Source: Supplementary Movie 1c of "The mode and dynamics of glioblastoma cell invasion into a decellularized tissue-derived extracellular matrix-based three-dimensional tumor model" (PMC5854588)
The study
The authors embed tumorspheres of patient-derived human glioblastoma cells (pdGCs, TS13-20) in 3D hydrogels, either collagen or decellularized extracellular matrix from patients' brain tissue (pdECM, blended 10:1 with collagen). They film the cells in the surrounding matrix and compare cell shape, speed and trajectories.

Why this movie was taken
It belongs to the set describing the movement of untreated cells in the two matrices. From the order in which the text cites the movies, this one is probably the collagen gel, but the caption does not say so and the frames carry no label. It is a single-panel, greyscale, transmitted-light-type view of live cells, with no fluorescent marker apparent. Invasion assays ran for up to 72 h on an inverted confocal microscope; the frame interval, start time and scale of this movie are not given.

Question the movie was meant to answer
What shapes do the cells take in the matrix, how do they move, and what routes do individual cells follow relative to one another?

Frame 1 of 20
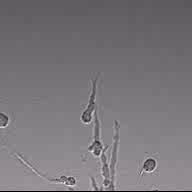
Patient-derived glioblastoma cells are invading a 3D fibrous gel, probably from a tumorsphere just outside the field, where the elongated cells converge. In other work, glioma cells in such matrices extend an actin-driven leading process, grip fibres through integrins, then use myosin II contraction to squeeze the nucleus and cell body forward through the pores. Proteases may widen the path, and followers can reuse tracks left by leaders. The movie will test which shapes the cells adopt, how they advance, and whether they share routes.

The population is already dispersed and polarised. The foremost cell carries a long tapering process that frays into fine branches at its tip, with a bulbous body behind, the form expected of mesenchymal-type migration. A second cell sends its process up close beside that body, and further elongated cells lie behind and alongside, so the front forms a loose, roughly aligned file, consistent with a shared path. Its body also bears a short side protrusion, perhaps exploratory. Off to one side, another cell extends a very long, thin process at a different angle. Nearby rounded cells, one with a thin process, may be pausing, preparing to divide, migrating in an amoeboid fashion or dying; one frame cannot distinguish these, nor show direction of travel.

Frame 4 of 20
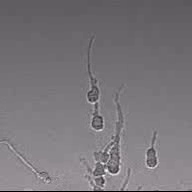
The cells now show their direction: they advance outward, each body following its own leading process, which fits protrusion, adhesion and then actomyosin contraction. The foremost cell lengthens its process into a fine, gently curved strand while its body moves up behind. The follower first bulges sideways and withdraws that lobe; its body then makes its largest advance in the last step as its process shortens, leaving it close behind the leader on nearly the same line. That strengthens the case for a shared route, though a matrix track or direct contact could equally guide it.

A neighbouring cell forks its process, keeps and extends one branch and loses the other, probably because adhesion or traction stabilised the winner. Another cell curves its process onto this one. The cell off to one side also hauls its body along its long process.

The rounded cell with a thin process was not dying: it becomes teardrop-shaped and grows a new process outward, opposite the old one, which was probably a trailing fibre or an abandoned front.

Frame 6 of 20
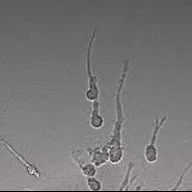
The cells are out of step with one another, each repeating the same cycle of protrusion, then body movement. The neighbouring cell shows it best: its leading process lengthens greatly first, mostly in the first step, then the long body shortens and its rear moves up in the second. That delay suggests the new adhesions must bear load before actomyosin contraction can bring the nucleus and rear forward. The off-side cell likewise makes most of its advance late, leaving a faint strand behind, probably a retraction fibre.

The isolated teardrop cell lengthens its process and splits the tip into two branches, one now longer, so it is again sampling routes. Its waisted body becomes oval as it advances, perhaps after the nucleus clears a tight pore.

The leader extends its tip while its body barely moves, and the follower's body also nearly stalls behind it. The crowded cells keep contact with the neighbour, but one sends a sideways process and partly withdraws it, while another points away, so sharing a route is not universal. New processes arriving from behind show that invasion continues.

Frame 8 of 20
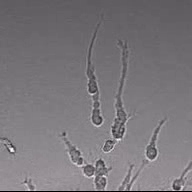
The crowded group is breaking up as its cells commit to different routes. The process that pointed away from the neighbour becomes a working front: it extends, then a cell body moves up along it and leaves the group. Bodies cross and touch too closely to trace every identity or to tell whether any divided.

The neighbouring cell advances its body in both steps while its tip extends and forks, so protrusion and traction can overlap rather than strictly alternate as I implied. A small body stays close behind it. The leader keeps more to the cycle: its tip extends first, then its body elongates and moves. The follower stretches forward while its rear barely shifts.

The teardrop cell loses one branch and thickens the other without moving its body, probably concentrating adhesion and actin in a single front. Behind it, another cell's process grows almost to its rear, a second candidate shared route, though contact or a common fibre could equally guide it. The off-side cell hauls itself toward the field's edge.

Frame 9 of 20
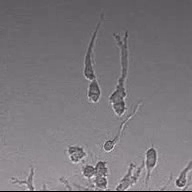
The cells show that polarity is reversible. The teardrop cell withdraws the front it had just thickened and becomes oval, with only a fine spike ahead and a process now behind it, while its body does not advance. The cell that left the crowded group also loses its front and becomes a compact, ruffled body, so I called its route "committed" too soon. Probably their adhesions failed and actin activity spread around the cortex; contact from the approaching process, or preparation for division, could also explain the teardrop's change.

The two forward files keep moving. The follower draws in its stretched rear and advances about twice as far as the leader, closing the gap behind it. The neighbouring cell moves forward while widening its fork.

Its departure reveals that the small body behind, which stays put, bears a long, thin process veering off at an angle. The side process beside the neighbour earlier was probably this one, so following close does not mean following the same route.

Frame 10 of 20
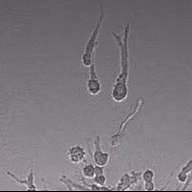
The former teardrop cell now seems to complete its reversal: its oval body is gone from its old site, and a two-lobed body lies back along the process that had formed behind it, which probably became its working front. The waist could mark a nucleus squeezing through a pore, though division or a second touching cell would look similar. The cell whose process had reached the teardrop's rear is also collapsing: its slender processes shorten into a compact, lobed body. Both partners therefore lost their fronts after meeting, which fits contact inhibition of locomotion, though the movie reports no signal between them.

The neighbouring cell contracts strongly: its lobed rear rounds up and advances while one fork branch lengthens, so traction and protrusion again coincide. The leader hauls its body forward faster than the follower, reopening the gap, and the follower extends a process through it, alongside the leader's rear. This does not separate track from contact guidance.

The small body moves along its own angled process, whose tip barely shifts, suggesting an anchored end; its fainter outline probably means it is leaving the focal plane. One crowded cell projects a process outward and advances, while the ruffled cell stays put, rounder and covered in small protrusions, perhaps blebs.

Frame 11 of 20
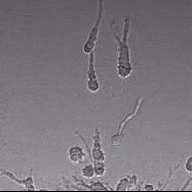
The neighbouring cell now converts its long anchored process into body movement: its rear makes the largest advance of the interval, while the main branch tip gains much less, so the cell becomes short and broad. The rounded rear and constricted neck of the last frame were probably an actomyosin-driven squeeze that has now carried the nucleus forward. The fork's side branch thins as the main branch stays thick, suggesting traction now favours one route.

The leader advances its body and sends its tip beyond the field. The follower barely moves its rear but thickens its process up to the leader's rear, with a bulge forming ahead of its round body. Cytoplasm may be moving forward before the nucleus can pass, so body speed differs even along a probable shared route.

Behind them, one crowded cell narrows into a beaded process pointing outward, and a second fine process lengthens at a diverging angle. The ruffled cell stays in place and now looks creased; blebbing or division could explain this. A two-lobed body drops back almost out of view, so movement is not all outward.

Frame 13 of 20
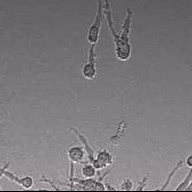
The neighbouring cell is now pulled between two fronts. Its rear advances strongly, then slows once the broad body reaches the fork, while the side branch I thought was losing regrows, thickens and extends beyond the field beside the leader's process. I therefore read a winner too early: traction probably remains divided, and the nucleus may sit at the junction until one adhesion yields.

The follower's forward bulge and round rear merge into one body that jumps ahead, then stalls, fitting a nucleus slipping through a constriction. Its process still reaches toward the leader's rear as the leader shortens and advances.

One crowded cell withdraws its beaded front and rounds into a spiky body, while the diverging process beside it thickens as cytoplasm probably enters it. The ruffled cell loses its crease but remains a single round cell, so no division is evident. The small body's angled process shortens toward its stationary base, weakening my anchored-tip reading, though loss of focus may contribute.

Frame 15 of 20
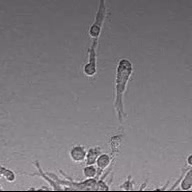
The neighbouring cell resolves its tug-of-war by abandoning both fronts and reversing. The main branch disappears first while the side branch shrinks to a beaded strand; the body stretches backward, its old rear sprouting small protrusions. By the second step the outward end is rounded and a long process with a split tip points back toward the crowded group. I expected one branch to win; instead, adhesion probably failed in both, and Rac/actin activity shifted to the former rear while myosin built a new trailing end. Contact of the side branch with the leader's process could have triggered this, but a mechanical barrier would also fit.

The leader and follower keep their polarity, although their bodies barely advance; the follower's process thickens and sprouts a side spike.

In the crowd, the diverging process collapses into a compact, irregular body and the spiky cell smooths, so rounding can follow failed protrusion. The original off-side cell has already left, but a second cell that came in behind it takes a similar sideways heading on a line nearer the tumorsphere. It had paused with its process extended and now hauls a beaded body along it toward the same edge, again protrusion before body movement. A new process lengthens from behind.

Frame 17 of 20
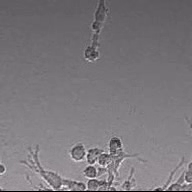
The neighbouring cell turns its reversal into sustained travel, so its polarity swap was real. Its rounded new rear follows the split process back toward the crowded group in two similar steps of about three body widths each, half as long again as any outward step it made. In projection its body retraces its outward path almost exactly, well within one body width, perhaps because the opened matrix resists less; an anchored process pulling strongly would also explain the speed. During the first step a forked side process sprouts from mid-body, then disappears, while a lower one lengthens and forks beside the crowd. The cell is probably testing new fronts while a contractile rear pushes it on. Its front now overlies the faint small body, which can no longer be told apart from it, and meets the crowd, so the lowest processes may not all be its own and contact could stop or redirect it.

The follower pauses, then its body jumps forward and becomes lumpy, probably with blebs from high cortical tension. The leader's round rear shrinks as its body swells ahead, suggesting contents squeezed through a neck. Both keep to the same line, supporting a shared route.

From behind, a new invader moves its body into a process whose tip fans into several branches. Most rounded crowd cells stay put, though one roughens; none visibly divides.

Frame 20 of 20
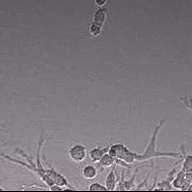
The neighbouring cell meets the crowd and turns roughly a right angle instead of pushing through. Its sideways process, one of several weak fronts before, first lengthens and fans at the tip, then settles into two strong branches, one outward and one sideways; only afterwards does the rounded rear swing in behind and the body stretch toward the fork. Contact inhibition probably suppressed protrusion against the other cells, though a gap in the fibres could also steer it. The lower process is no longer clearly its own; a spindle-shaped cell now points up from there.

The follower smooths its lumpy surface, barely moves, then makes two large advances and contracts into a short, two-lobed body. The leader moves almost out of view, but a round body, probably its rear, still lies just ahead of the follower, in contact or nearly so until the last step, when only a sliver separates them. The pair therefore stays too close to tell guidance by contact from guidance by a matrix track.

The new invader lengthens several branches before its rear mass closes up. The isolated round cells stay put, undivided.

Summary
Glioblastoma cells invade this gel by repeating a cycle: a cell extends a long, often branched process, anchors it, then draws its body forward. Known mechanisms would be actin protrusion, integrin adhesion and myosin II contraction; none is labelled here. The same cells appear, frame for frame, in the clocked overview, Movie 1a. It shows their tumorsphere just outside this field, 15 min between frames, and a span from 28 h 30 min to 33 h 15 min.

Cells are already polarised at frame 1. By frames 4–8 they advance out of step, with bodies often lagging behind their processes. Around frames 8–10 the crowd loosens, some cells round up, and the teardrop cell loses its front and seems to reverse after another cell's process reaches its rear; that process collapses too. The neighbouring cell carries two fronts by frame 9, abandons both by frame 15, travels back, then turns sideways at the crowd by frame 20. Leader and follower keep going outward along one line throughout. New branched invaders arrive late, while two round cells stay nearly still from frame 9.

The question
The movie answers this partly. Shapes are clear: most moving cells are mesenchymal-like, with a long leading process and a bulbous rear (frames 1, 8, 10), some with branched fronts (frames 10, 20). Others are round, ruffled or lobed, but rounding accompanies pausing more than travel, so amoeboid migration is not established. Movement is saltatory and reversible: leader and follower average about two body widths per hour, yet the follower covers roughly three quarters of its path in 6 of 19 intervals. Routes differ: from frame 4 the follower's body passes within about a quarter of a body width of the leader's path, whereas the neighbouring cell runs beside them, then returns, and others diverge. The frames cannot show whether a matrix track, contact or a shared fibre guides followers. Speeds in micrometres are not given, because the overview's scale bar carries no length, and the gel type is unconfirmed.

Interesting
1. The neighbouring cell reverses after supporting two fronts (frames 9–15), then retraces its path almost exactly, about six body widths in 30 min, faster than its outward travel. In other branched cells, competition between protrusions sets direction (PMC12757058); here it may have destabilised polarity, and the opened path may ease return. The reversal is certain; its cause is not. Image Rac and myosin activity with labelled fibres, and laser-cut one branch.

2. The follower's body passes through bulged, necked and lobed forms and jumps between stalls, while its process stays extended. Its nucleus may limit passage through pores; glioma cells in brain tissue likewise form a swelling in the leading process before the nucleus deforms and follows (reviewed in PMC5293275). I am confident in the jumps, less in the nucleus. Label nuclei and compare pore sizes, lamin A/C knockdown and myosin II inhibition.

3. Meetings coincide with lost or redirected fronts twice: the neighbouring cell turns on reaching the crowd, and the teardrop and its approaching partner both retract (frames 8–10). Contact may redirect protrusion, but two cases are few. The two round cells hardly move for 2 h 45 min (frames 9–20) without dividing, so they may be quiescent, arrested or poorly adherent. Quantify many collisions, block N-cadherin or Eph signalling, and add cell-cycle and viability reporters.

